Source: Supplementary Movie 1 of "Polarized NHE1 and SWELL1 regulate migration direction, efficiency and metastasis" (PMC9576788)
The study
The authors ask how ion transporters, ion channels and water channels that control cell volume contribute to the migration of human breast cancer cells, using collagen I-coated microchannels moulded in PDMS, live imaging, optogenetics, mathematical modelling and animal models.

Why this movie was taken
It is part of the basic description of SWELL1 (LRRC8A), a chloride channel known for its role in regulatory volume decrease. One MDA-MB-231 cell expressing SWELL1-GFP (green) is filmed by live confocal microscopy as it migrates in confinement. No knockdown, drug or light stimulation is mentioned for this movie. There is a single panel showing only the green channel; the channel walls are not marked. The paper's standard confining channels are 3 µm wide, 10 µm high and 200 µm long, but the dimensions are not stated for this movie. The printed clock (h:min) runs from 00:00 to 02:00 over 13 frames, so about 10 min apart if evenly spaced. Scale bar 10 µm.

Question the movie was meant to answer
Where in the cell is the SWELL1-GFP signal while the cell migrates in confinement, and does its distribution change over time?

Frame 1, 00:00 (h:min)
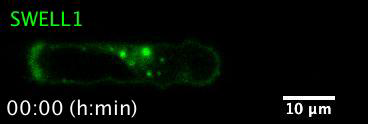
A single MDA-MB-231 breast cancer cell fills a narrow channel, elongated to about 36 µm long and 7–8 µm across, with its long sides held straight, presumably by the unmarked walls. SWELL1 (LRRC8A) is the essential subunit of the volume-regulated anion channel. In other work, swelling opens this channel, chloride and organic osmolytes leave, water follows and the cell shrinks. If such efflux were concentrated at one pole, it could help that end lose volume while the opposite end gains it, so location matters for migration.

SWELL1-GFP is already polarized: it traces the whole plasma membrane, but one end carries a thick, bright cap, while the sides and the rounded opposite end have only a thin, faint rim. Without a membrane marker, folded or piled-up membrane could contribute to the cap. Bright puncta near mid-cell are probably SWELL1 in secretory or endolysosomal compartments, or overexpressed protein in transit. The large signal-free space between the cap and the puncta probably contains the nucleus, though it is unstained.

One frame cannot show which end leads. The following frames will test whether the rich pole is front or rear, and whether the enrichment persists as the cell moves.

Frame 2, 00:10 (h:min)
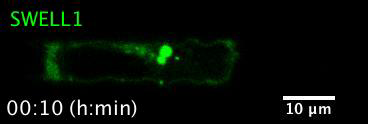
The cell has moved about 3 µm along its channel, away from the SWELL1-rich cap, so that pole is the rear, at least over this first step. Both ends advanced by similar amounts and the length stayed near 37 µm, so rear retraction is keeping pace with front advance, at roughly 0.3 µm/min.

SWELL1-GFP stays concentrated at the rear as that membrane moves forward, and the cap is now a broader, more diffuse band. Channels may be retained or continually resupplied there, but retracting membrane could also fold and thicken it. Rear enrichment would suit local chloride and water loss helping the trailing end shrink, though this movie measures neither flux nor volume. The leading edge has changed from rounded to blunt, with faint SWELL1 along it, so the front is poor in channel rather than devoid of it.

Two intense SWELL1-positive bodies now touch ahead of the presumed nucleus. They may be clustered endolysosomal or secretory compartments, but a focus shift could also make them look larger.

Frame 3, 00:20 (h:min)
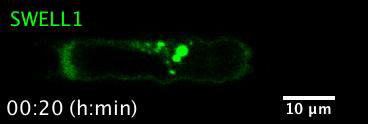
The cell keeps migrating in the same direction with its SWELL1-rich pole trailing, so the rear assignment now holds over two steps. The rear and front each advanced about 2.5–3 µm and the length stayed near 37 µm, meaning retraction still matches protrusion. The SWELL1-GFP cap travelled with the retracting membrane instead of being left behind or spreading along the sides. That fits channels being held or replenished at the rear, although folding of compacted membrane could still add to the signal.

The leading edge has rounded again and carries only faint SWELL1, so its blunt shape was transient while the polarity persisted.

The two intense bodies moved forward about 3 µm, still touching, so they are being carried with the cell. Smaller SWELL1-positive puncta now curve around the front of the signal-free space, which strengthens its reading as the nucleus with perinuclear secretory or endolysosomal compartments ahead of it. At this interval, individual vesicles cannot be tracked to the rear.

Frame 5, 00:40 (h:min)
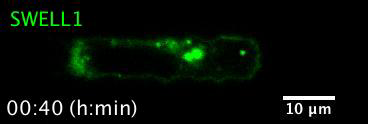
The cell has slowed while its rear SWELL1 cap has grown. Rear and front advanced only about 2 µm in 20 min, roughly 0.1 µm/min against 0.3 before, mostly in the first half, and length stayed near 36 µm. Over the same interval SWELL1-GFP at the rear became brighter and thicker: its summed signal rose by about 30% and now exceeds that at 00:00 by about 60%, while the side membrane did not brighten. Channel therefore accumulates there without fast retraction, which argues against simple piling-up by rapid shortening, although slack or folded membrane remains possible. The cap looks more granular, with small puncta on its cytoplasmic side; these could be vesicles delivering or retrieving channel.

The leading edge is blunt again and still SWELL1-poor, although one punctum lies about 3 µm behind it and a short stretch of side membrane there is brighter. Both could reflect local trafficking or a change in focal plane.

The large perinuclear bodies regrouped as they moved forward, so they behave like mobile compartments rather than a fixed aggregate. Small undulations along one side stay put while the cell passes, suggesting its membrane is pressed against an uneven wall.

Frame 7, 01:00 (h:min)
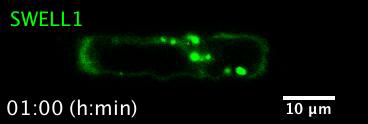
The cell creeps forward while its SWELL1 compartments rearrange much faster than it moves. Rear and front each advanced about 1.2–1.5 µm in 20 min, slightly slower than before, and length stayed near 36 µm, so retraction and protrusion remain matched.

SWELL1-GFP still marks the rear, now as a narrower, smoother crescent lining the rounded trailing membrane, with fewer distinct puncta inside it and somewhat less total signal. Channel may have merged into the membrane or been retrieved, or rear folds may have flattened; a focus change could look similar. The front rim is slightly brighter but remains much weaker, and the bright stretch of side membrane behind it has lengthened and stays, so SWELL1 is not wholly excluded from the front half.

The touching perinuclear pair appears to have separated: one body stays ahead of the presumed nucleus, while the other probably travelled about 8 µm forward over the two steps, ending near the leading edge. That outpaces the cell, suggesting motor-driven transport, probably along microtubules, though identity is uncertain at this interval. No fusion is seen, and whether such a compartment supplies the front membrane cannot be told from its position.

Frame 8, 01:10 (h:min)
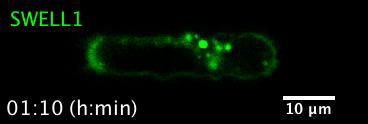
The cell picks up speed again with its polarity intact. Rear and front each advanced about 1.8 µm in 10 min, more than twice the mean rate of the previous 20 min, and length stayed near 36 µm, so retraction and protrusion still rise and fall together. SWELL1-GFP remains a crescent on the trailing membrane and is about as strong as at its 00:40 level, so the enrichment has persisted through slowing and renewed advance. That favours continual retention or resupply of channel at the rear, although compacted membrane could still contribute.

The leading edge has rounded into a smooth lobe, perhaps from a pressure or cortical tension change. Its SWELL1 rim is the brightest so far, up by about a fifth, but still less than half as bright as the rear, with one small punctum just inside. The bright stretch of side membrane behind it has faded.

The large body near the front is gone from there, and several bodies now cluster ahead of the presumed nucleus. It may have returned about 7 µm rearward, left the focal plane or given up some channel to the front rim; the coincidence with the brighter rim is suggestive only. This weakens my earlier idea of directed forward transport; bidirectional movement is equally plausible.

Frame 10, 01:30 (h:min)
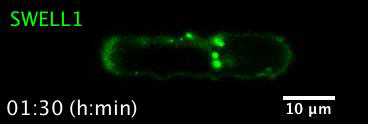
The cell keeps crawling with its SWELL1 polarity intact. Rear and front each advanced about 3 µm in 20 min (roughly 0.15 µm/min) and length stayed near 36 µm, so the pickup was modest but sustained. SWELL1-GFP at the rear held its strength at 01:20 and has now dimmed by about 15%, though it is still more than twice as bright as the front. The side membrane did not dim with it, so bleaching of the whole cell is an unlikely cause; channel may be leaving the rear surface, folds may be opening, or the rear may have shifted in focus. A short patch of side membrane just behind the leading edge is brighter, too small to count as redistribution.

The large bodies now line up across the cell ahead of the presumed nucleus, perhaps gathered by microtubule motors or by the advancing nucleus. Beside the nucleus, a strip of cytoplasm holds diffuse SWELL1 and small puncta, a plausible vesicle route to the rear, though no direction is resolved. One punctum at its outer edge stays put while the cell passes, as if membrane there were held against the wall.

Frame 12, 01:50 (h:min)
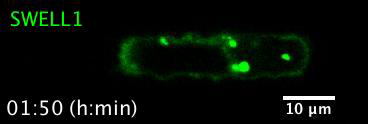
The cell keeps its rear-enriched SWELL1 while advancing a little faster: rear and front each moved about 3.5 µm in 20 min, with length still near 36 µm. The rear SWELL1-GFP crescent looked crisper at 01:40, then broadened around the rounded rear, but its brightness did not recover and stays about 15–20% below the 01:20 level. The loss at 01:30 was therefore not a one-frame flicker. The cap can shrink while the cell moves steadily, so speed does not depend simply on how much channel sits there. The leading edge is blunt and its rim remains weaker.

The large bodies first regrouped into a cluster of about five ahead of the presumed nucleus, then dispersed. Two now touch near one side, and another lies about 4.5 µm behind the front, probably after an 8 µm forward run in 10 min. Such repeated excursions suggest motor-driven trafficking, though identities are uncertain. Another bright body sits beside the nucleus about 8 µm from the rear, where a fainter one lay earlier, so it shows no net rearward delivery. The fixed bulge in the side membrane persists after its punctum fades, favouring an uneven wall.

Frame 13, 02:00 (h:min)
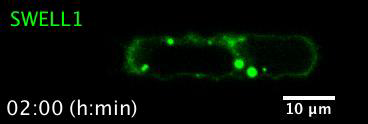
The cell ends the movie still migrating with SWELL1-GFP enriched at its rear. The rear advanced about 1 µm and the front about 1.6 µm in 10 min, with length still near 37 µm. Over two hours the cell has covered roughly half its own length without reversing. The rear crescent is thinner and dimmer than at 01:50, back near its 00:00 brightness, and the newly rounded front rim is brighter, so the rear is now only about twice as bright as the front, the weakest contrast of the movie. The cap thus built up over the first 40 min, stayed high until about 01:20 and then declined, without the side membrane dimming. The position of the enrichment is stable while its amount changes over tens of minutes, which suits channel exchange better than a fixed deposit, though rear membrane folding or focus could also vary.

The touching bodies have separated to about 3 µm, so they had not fused. The body near the front is gone, with only a small punctum left ahead of the pair; it may have moved back or left focus. A bright body now lies on the inner side of the rear cap, perhaps cargo arriving or channel being internalized, but its origin was not seen. The movie establishes location; it does not show channel activity or whether rear SWELL1 drives migration.

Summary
The MDA-MB-231 cell crawled in one direction for two hours, keeping SWELL1-GFP concentrated at its rear. SWELL1 is the essential subunit of a swelling-activated anion channel. In other work, its opening releases chloride and osmolytes, water follows and the cell shrinks [PMC6451053], so rear channels could help the trailing end lose volume.

At 00:00 the membrane already carried a bright cap at one pole, and movement by 00:10–00:20 showed this pole to be the rear. The cell covered about 18.5 µm, fast until 00:20 (about 0.3 µm/min), slowly from 00:20 to 01:00 (about 0.1), then at about 0.15 µm/min. Length stayed at 36–37 µm, so retraction matched protrusion. The cap moved with the rear. It grew by about 60% up to 00:40 as the cell slowed, stayed high until 01:20, dropped by 01:30 and was back near its starting level by 02:00. Bright internal compartments rearranged, mostly ahead of the presumed nucleus. Ion flux, water flow and volume were not measured.

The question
SWELL1-GFP lies around the whole cell outline, is enriched at the trailing edge and is weak at the sides and front. It also fills bright internal compartments. The movie answers the location question clearly for this cell: the rear was about 2–3 times as bright as the front in every frame, with the strongest contrast at 00:40, and the displacement from 00:00 to 02:00 identifies the rear. The answer on change over time is also fairly clear: polarity never reverses, but its strength rises and then falls, and the front–rear contrast is lowest at 02:00. Without a membrane marker, folded rear membrane could inflate the enrichment. In another movie of this study, a different migrating cell shows a similar rear cap of the water channel AQP4-mCherry; that could mean the two channels are placed together, or that rear membrane collects membrane proteins in general. One cell cannot show how general the pattern is, and location does not show channel activity. This cell is about 8 µm across in view, so its channel is probably wider than the 3 µm standard.

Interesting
First, the cap's amount changed over tens of minutes while its position held, and it was large when the cell was slow. Channel may be continually exchanged; I am moderately confident. The side membrane did not dim during the late decline, which makes general bleaching unlikely, but focus or membrane folding could contribute. FRAP at the rear, with a membrane marker and z-stacks, would test this.

Second, SWELL1-rich bodies, some appearing about 2 µm across, mostly stayed ahead of the presumed nucleus, with apparent excursions toward the front. They may be endolysosomal or secretory compartments moved along microtubules, or an overexpression product; in muscle cells LRRC8A has been found in a subset of lysosomes [PMC12466849]. Position is certain, identity is not. Nuclear, LAMP1 and Golgi markers, endogenous tagging, second-scale imaging and nocodazole would help.

Third, length stayed nearly constant while speed changed severalfold, suggesting that front and rear are mechanically or hydraulically coupled. The constancy is clear, the mechanism a guess. Three-dimensional volume imaging during local rear contractility or SWELL1 perturbation could separate membrane tension from water-flow coupling.

